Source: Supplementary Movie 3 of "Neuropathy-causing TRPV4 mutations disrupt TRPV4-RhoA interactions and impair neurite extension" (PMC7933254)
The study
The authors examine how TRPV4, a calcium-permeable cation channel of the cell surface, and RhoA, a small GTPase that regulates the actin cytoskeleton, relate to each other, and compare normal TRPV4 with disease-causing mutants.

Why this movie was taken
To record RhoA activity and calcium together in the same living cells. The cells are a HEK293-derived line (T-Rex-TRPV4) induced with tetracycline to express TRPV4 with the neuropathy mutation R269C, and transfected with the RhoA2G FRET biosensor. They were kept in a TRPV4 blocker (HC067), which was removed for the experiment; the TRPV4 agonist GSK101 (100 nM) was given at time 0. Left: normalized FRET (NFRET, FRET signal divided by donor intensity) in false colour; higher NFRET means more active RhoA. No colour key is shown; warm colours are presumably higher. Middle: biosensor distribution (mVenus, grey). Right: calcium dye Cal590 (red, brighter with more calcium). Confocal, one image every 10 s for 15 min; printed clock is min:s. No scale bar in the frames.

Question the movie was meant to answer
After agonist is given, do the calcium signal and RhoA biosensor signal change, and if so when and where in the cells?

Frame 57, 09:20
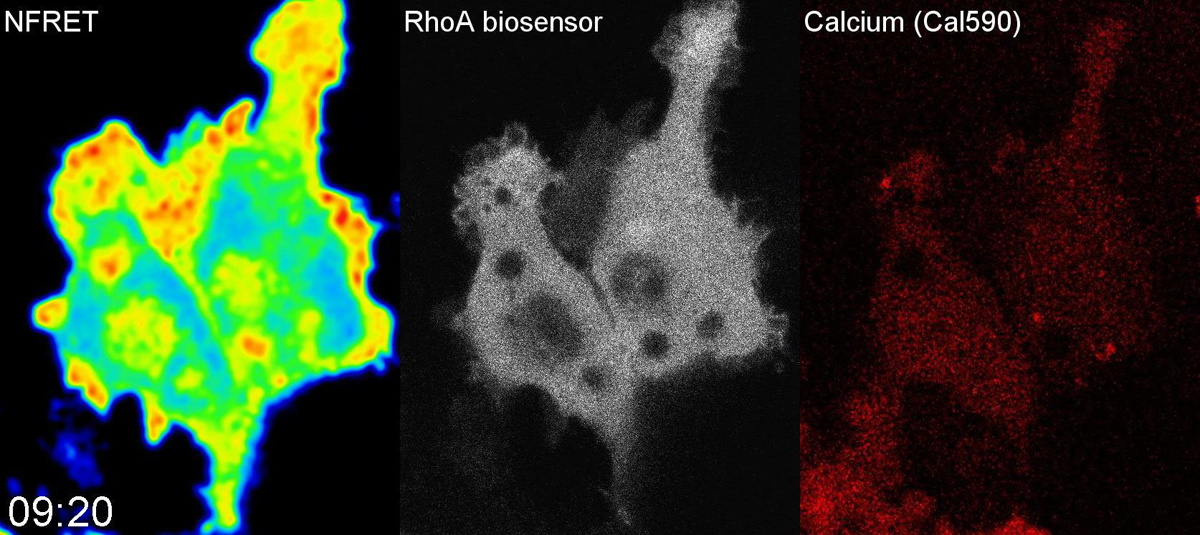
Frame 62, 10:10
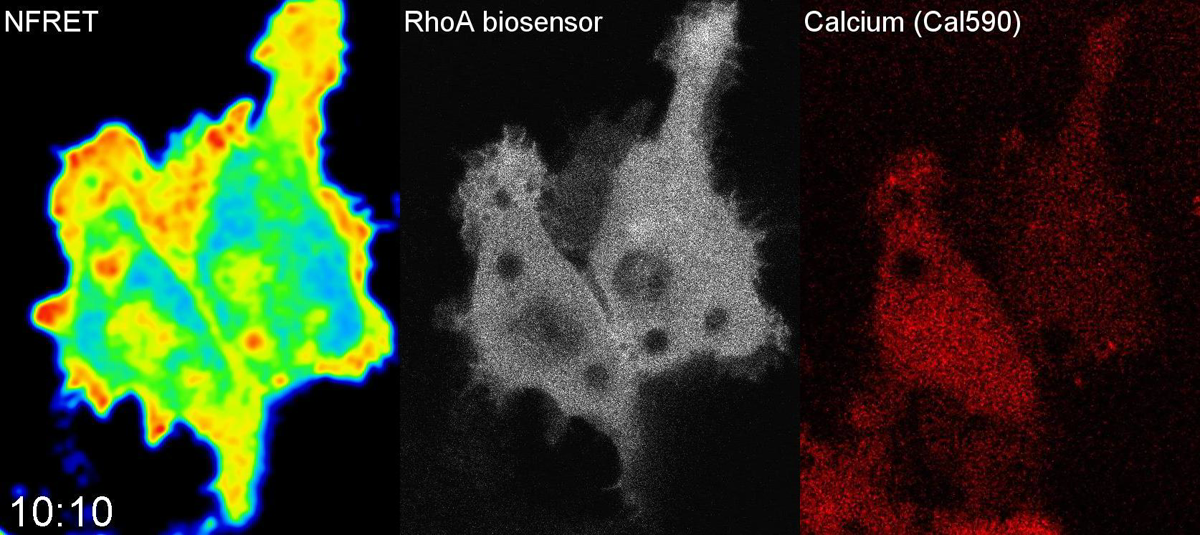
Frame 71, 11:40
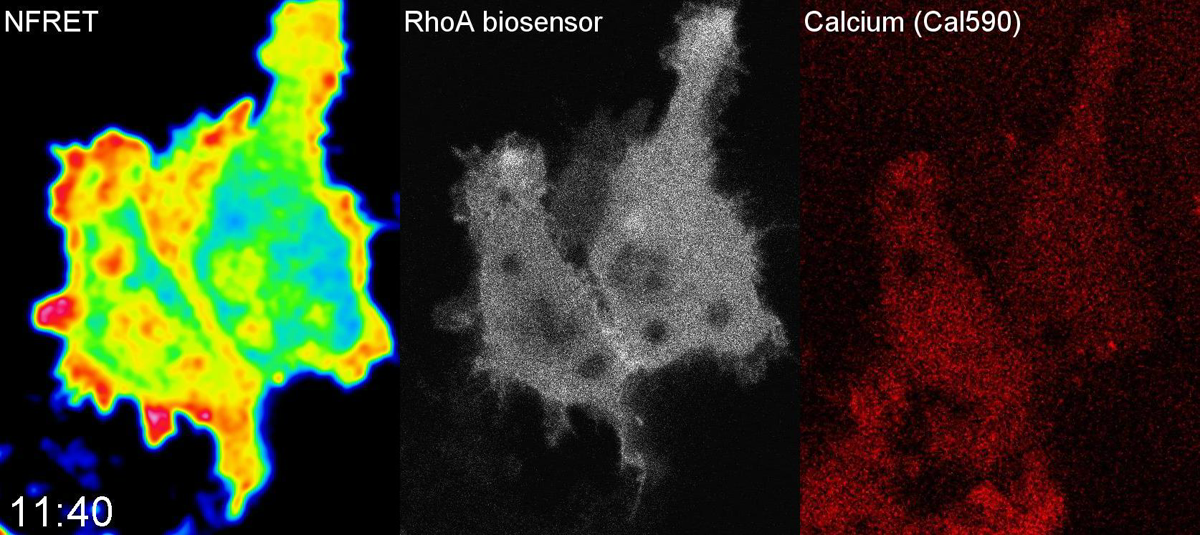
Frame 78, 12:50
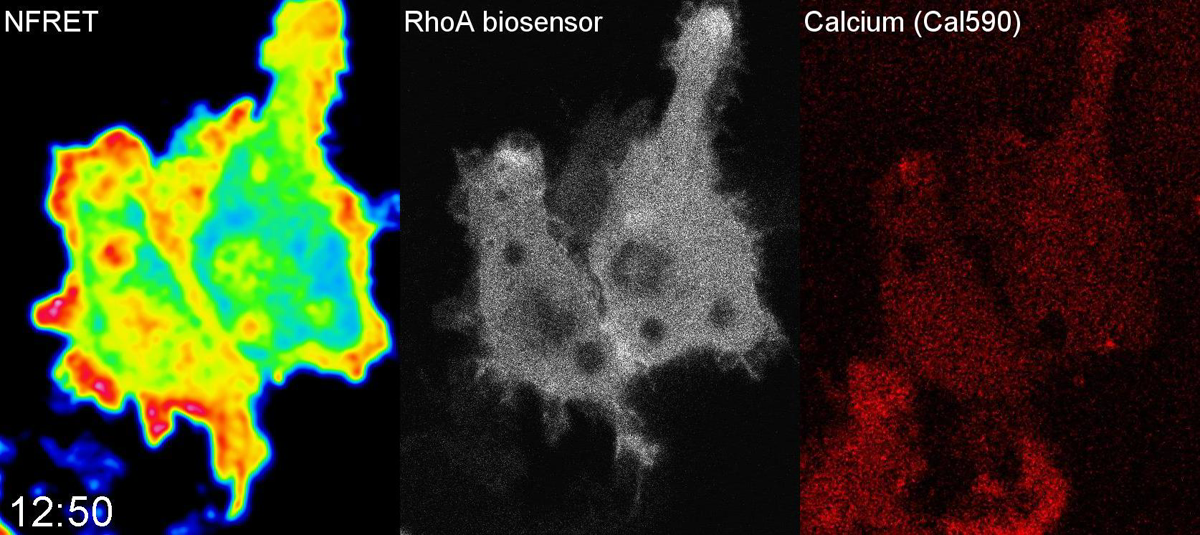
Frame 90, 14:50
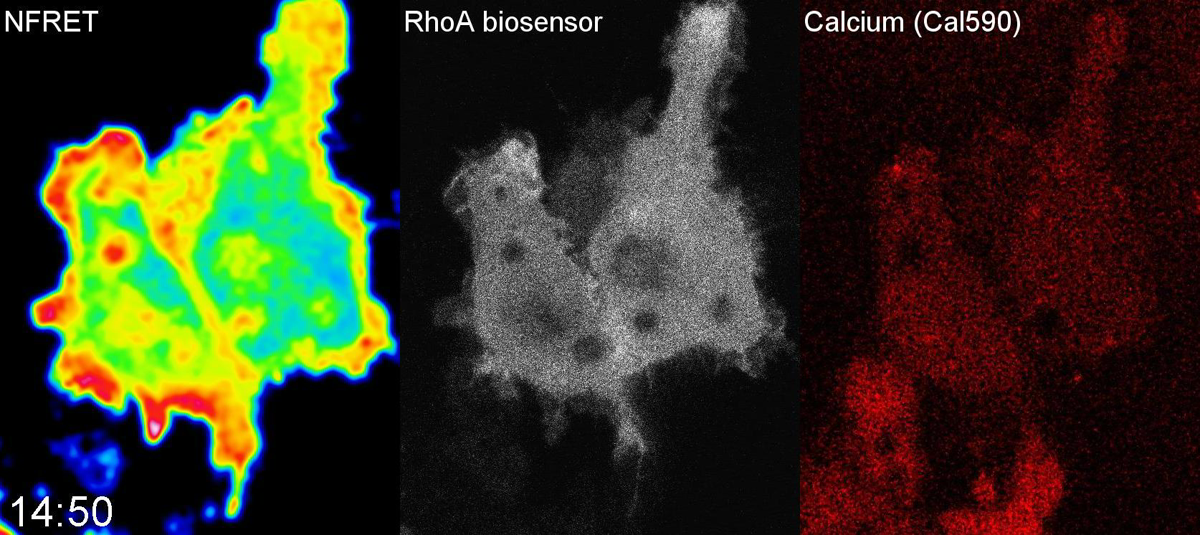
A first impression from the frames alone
RhoA activity rises from the lower tail and margins toward the upper body, and recedes first in the last region to respond. Seen: NFRET rises first in the tail, outer corner and lower body (about 09:20-10:40), then higher in the body by 11:00-11:40. A low-NFRET zone beside the upper contact never fully fills and reopens first at about 13:10-14:00, while Cal590 occupies the whole body. Inference: calcium may be permissive, with local GEF, GAP, adhesion or actin deciding where RhoA switches on. The zone beside the cell contact could be a junction-associated GAP domain. Cell thickness, sparse sensor at margins and spatial or temporal smoothing could shape part of this, but the low and high areas of the body both contain dense sensor.

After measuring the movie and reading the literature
Uneven RhoA rise, strong at cell contact rim
In the one cell that responded, calcium rose throughout within about 20 seconds, but the RhoA sensor signal rose about half a minute earlier at the lower edge than at the left and contact sides, and rose strongly, not weakly, along part of the rim touching a neighbour; the cause is untested.

The tests that would identify a cause (binding-dead sensor, unsmoothed donor and FRET images, a labelled GAP) cannot be run on this movie. Two tests that could be run came out against the reader: there is no smooth upward sweep, and the contact rim is not a dead zone.

One cell, on the left, responds. Its calcium dye rises almost together across the body, half-rise 9.50-9.85 min over 43 tiles, the lower part leading by 10-20 s. The RhoA sensor follows about a minute later. It is uneven: tail base and lower strip reach half-rise at 10.07 and 10.14 min, before the low right (10.59), mid contact (10.83) and left body (10.97). The upper body is too weak to time. Rise and retention are greater low in the cell (rho 0.66 and 0.84), but timing in 28 responding tiles does not follow height (rho -0.11).

The low zone is a patch inside the upper body (+9 to +17). The rim beside it, along the mid and lower contact, gains 51-56, though the uppermost contact segment gains less. The mid-contact rim keeps only 0.54-0.65 of its rise. It was not the last region to respond, and sensor recovery could account for about half of the fall. In Movie 1, the one other movie where a contact was measured, the contact rim gained 50. A junction-linked GAP zone is therefore unlikely.

I also tested whether margins respond more than interiors. They do in 2 of 5 movies, this one and Movie 1, and not in Movies 2, 4 and 5. Here the contrast shrinks on correction for sensor density, to 20.4 against 17.5 in the dense half. The rise is larger where baseline is lower in all five movies, which a compressed colour scale could also produce. Before the response, NFRET tracks inverse sensor density in both cells (r -0.86 and -0.81). Optical and arithmetic effects may thus carry much of the pattern; false edge gradients in ratio images are published (PMC8418531).

Yet the low-right rim rises by 55 while its sensor barely changes, so some regional difference is probably real. The likeliest reading (inference, about 45%) is activation near the membrane with local differences. The paper says the response is strongest near the perimeter and plots one curve per signal for this cell; Supplementary Fig. 5 adds no regional timing. Peripheral RhoA rises exceeding central ones are known (93% against 33%, PMC4857094). What is left as new is the regional order in one cell, with its mechanism untested.

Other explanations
1. Sensor density, thickness, blur and moving edges as the main cause, about 35%. For: the density dependence and the corrected contrasts above, sideways shift of the tail, blur in Methods, sensor-poor vacuole looks hot. Against: low-right rim rise without sensor change, map survives the linear correction. Not separable without raw channels.
2. Junction-linked GAP zone, about 4%. For: the low patch lies beside the upper contact, and the uppermost contact region rises little (+8). Against: the mid and lower contact rim rises as much as free margins, Movie 1's contact rim rises +50. The partial fall of the mid-contact rim coincides with sensor recovery (94 to 108), which predicts about half of it.
3. Local calcium, about 6% for the early lower edge. For: calcium 10-20 s earlier there. Against: too short for 0.5-0.9 min, rho of tile timings -0.09, of amplitudes 0.13.
4. Regional GEF, adhesion or actin differences not tied to the membrane margin, about 10%; no marker in this movie.

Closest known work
Nearest: PMC4857094 (opened): thrombin-stimulated endothelial cells, RhoA FRET change 93% in peripheral high-activation regions against 33% towards the centre, heterogeneous within one cell. Same: uneven RhoA rise inside a cell. Differs: receptor stimulus, cell type, no paired calcium. Left as new: only the order and local fall-back in one TRPV4 R269C cell with paired calcium.
PMC7933254 (source, opened): same cell, no regional timing.
PMC4592971 (opened): RhoA sensor active mainly at the periphery; discusses GEF/GAP gradients.
PMC6125323 (opened): calcium-mediated RhoA activation by histamine, measured at endothelial cell borders.
PMC8418531 (opened): false edge gradients in ratio images.
PMC11548655 (opened): ionomycin raises RhoA FRET in fibroblasts.
PMC11974816 (title and opening only): TRPV4 calcium and lamellipodia.

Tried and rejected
A smooth wave (timing uncorrelated with height). A junction GAP zone. Calcium amplitude as the cause. My own first claim of a general margin-over-interior rule: the depth test gave 2 of 5 movies and little remained in the dense half of this cell, so it was narrowed. A pure density artefact is not excluded; the correction is linear and approximate. Half-times for rises below 20 units, spikes, tail tip and outer corner were not relied on because of noise or moving edges. Checks failed. Not possible here: binding-dead sensor, isolated against touching cells, labelled p190RhoGAP, unsmoothed channels.

